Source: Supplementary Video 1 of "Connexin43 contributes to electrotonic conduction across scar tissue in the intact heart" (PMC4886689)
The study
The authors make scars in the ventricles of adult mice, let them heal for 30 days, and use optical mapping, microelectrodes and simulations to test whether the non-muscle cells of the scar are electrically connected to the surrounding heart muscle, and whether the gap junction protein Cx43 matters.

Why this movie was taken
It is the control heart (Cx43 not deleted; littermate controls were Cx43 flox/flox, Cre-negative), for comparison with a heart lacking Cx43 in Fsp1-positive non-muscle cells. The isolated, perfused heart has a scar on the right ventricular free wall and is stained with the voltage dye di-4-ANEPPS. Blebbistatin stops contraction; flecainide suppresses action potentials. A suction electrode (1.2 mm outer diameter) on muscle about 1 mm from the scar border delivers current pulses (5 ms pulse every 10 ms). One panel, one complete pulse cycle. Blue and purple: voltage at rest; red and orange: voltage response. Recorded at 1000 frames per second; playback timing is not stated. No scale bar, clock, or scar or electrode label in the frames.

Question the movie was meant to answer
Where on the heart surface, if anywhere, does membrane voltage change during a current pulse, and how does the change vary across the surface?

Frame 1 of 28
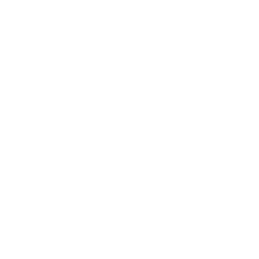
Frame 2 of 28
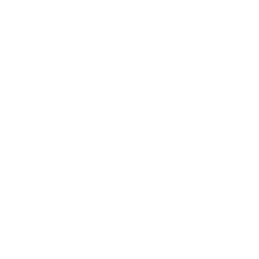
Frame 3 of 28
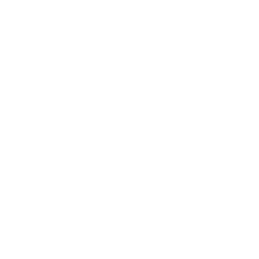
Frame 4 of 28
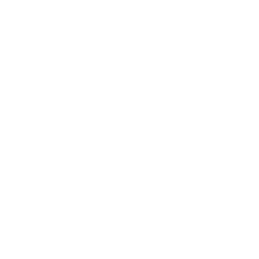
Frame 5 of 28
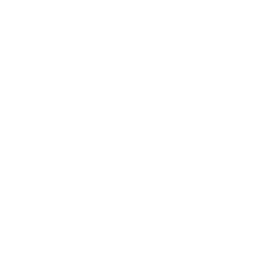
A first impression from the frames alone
The core swings in the opposite direction to the surrounding polarised tissue on every pulse. Seen: the core reads at or below rest while the arms charge (frames 1, 9, 10), creeps up late in the drive (2, 11), jumps as the arms start to fall (3, 12), and is the highest reading in view once the arms have gone (5, 6, 14). Two separate pulses show the same order. Established: bidomain tissue with unequal conductivity along and across fibres can carry opposite polarisation under and beside an electrode. Inference: the core combines a fast, stimulus-locked negative component with a slower positive one like that of the arms. The negative component could be a virtual-electrode effect, tissue altered by suction, or an optical or electrical electrode artefact. Part of the post-pulse height is probably an offset, because the whole map reads zero at the turn of the cycle. The abrupt reversal cannot come from a constant offset.

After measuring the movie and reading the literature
Signal under the electrode opposes its surroundings at switching
In one control heart, at every current switch seen, the signal from the patch under the stimulating electrode moved opposite to the muscle beside it; a second heart showed only a weaker, delayed version, and the cause (known electrode polarisation, an imaging artefact or delay) was not tested.

The cause cannot be settled from these movies: no reversed-polarity, dual-band, microelectrode or dead-tissue control is available, and the one comparable movie does not clearly repeat the effect.

The horseshoe's core is the site of the glass suction electrode. The paper's Fig. 3 locates the electrode there and covers it with a black disc.

In the control heart, the core moves opposite to the left arm at 3 of 3 pulse onsets (core -0.33 to -0.38, arm about +0.43 of the colour range) and 3 of 3 offsets (core about +0.22, arm about -0.16). Far tissue varies by about 0.02. Pixels falling at onset are 97-99% inside the electrode disc, against 6% by chance.

The original title is too broad. Between the edges the two often move together: 13 of 27 steps share sign, and the lag is 113 degrees, not 180. 'Below rest' and 'highest in view' depend on a per-pixel reference taken while voltages are already turning.

In the knockout heart, the core falls by 0.10 in 2 of 2 onsets while the arm rises, but this continues a fall already under way and there is no clear jump at offset. With timing taken from the arms, simple delay fits it better than a signed fast term (0.012 v 0.022). The abrupt reversal is therefore seen in 1 of 2 hearts.

For the control core, the same test favours a sign reversal: a delayed positive response leaves 0.135 unexplained, a signed fast term 0.005. That advantage shrinks to 0.022 v 0.011 if onset is half a frame later, and the arms also acquire negative fast terms, so the fitted coefficient alone proves nothing.

I favour an anode-like virtual electrode at 0.45. Bidomain simulations predict hyperpolarisation under an anode, depolarisation alongside and change over milliseconds (PMC4461281); stomach optical mapping shows the layout and its reversal with polarity (PMC13145316). An artefact of imaging through glass onto sucked, current-carrying tissue stands at 0.30, delay alone at 0.20. Pulse polarity was not found in the passages read.

No passage found in the paper describes this signal, and its maps mask the site; it does concede that extracellular fields might contribute to scar voltages. What remains is a plausible, unreported instance of known electrode behaviour in one heart. It cautions against reading signals beside the electrode as simple spread and does not test the scar result.

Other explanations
1. Electrode or optical artefact (0.30). For: confined to the electrode footprint; the authors mask it; suction, glass reflection and electrode chemistry could alter signal. Against: covers only 37-48% of the disc and is a crescent in the knockout; part of it is slow, like membrane charging. No control excludes it.

2. Delayed positive charging, no sign reversal (0.20). For: lags of 113 and 69 degrees; preferred by the fit in the knockout, and nearly adequate in the control if onset is half a frame later. Against: in the control the core falls 0.33-0.38 at onset after falling only about 0.07-0.09 in the previous step, and jumps at 3 of 3 offsets; the delay fits need two 30 ms filters, far slower than the arms.

3. Per-pixel zero or display scaling as the whole cause (under 0.05). It sets absolute heights, including much of the post-pulse peak. Against: steps are unaffected, and frames 7-8 show the fall with no reference frame displayed between them.

4. A scar property: rejected; the labelled scar is lower left.

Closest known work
NEAREST: PMC4461281 (opened in part): bidomain simulation of unipolar pacing; hyperpolarisation under an anode, depolarisation alongside, changing over milliseconds; it cites experiments in refractory cardiac tissue with adjacent opposite signs. Same: layout and time dependence. Differs: simulation, no suction electrode or pulse train.
PMC13145316 (opened in part): optical mapping of swine stomach; anodal pulses give a hyperpolarised centre with depolarised side lobes, reversed by polarity. Same: imaged layout. Differs: organ, known polarity, long pulses.
PMC7018966 (opened in part): later paper using the same suction-electrode and flecainide method, 100 ms pulses; searches for 'virtual' and 'hyperpolar' found nothing.
PMC5366349, PMC3590574: search results only.
Left as new: only this instance, under a suction electrode in one flecainide-treated mouse heart.

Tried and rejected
Full antiphase: rejected (113 degrees; 13 of 27 steps share sign). Core as scar: rejected. Looped or copied frames: rejected. The knockout as a repeat of the abrupt reversal: withdrawn after the test in a check. The fast/slow coefficients of checks as proof of sign: withdrawn, since they change with assumed timing and the arms also acquire a negative fast term. The first knockout search picked a stray edge pixel and was redone with median filtering. The large negative knockout region in a check spreads well beyond the disc and is not used.

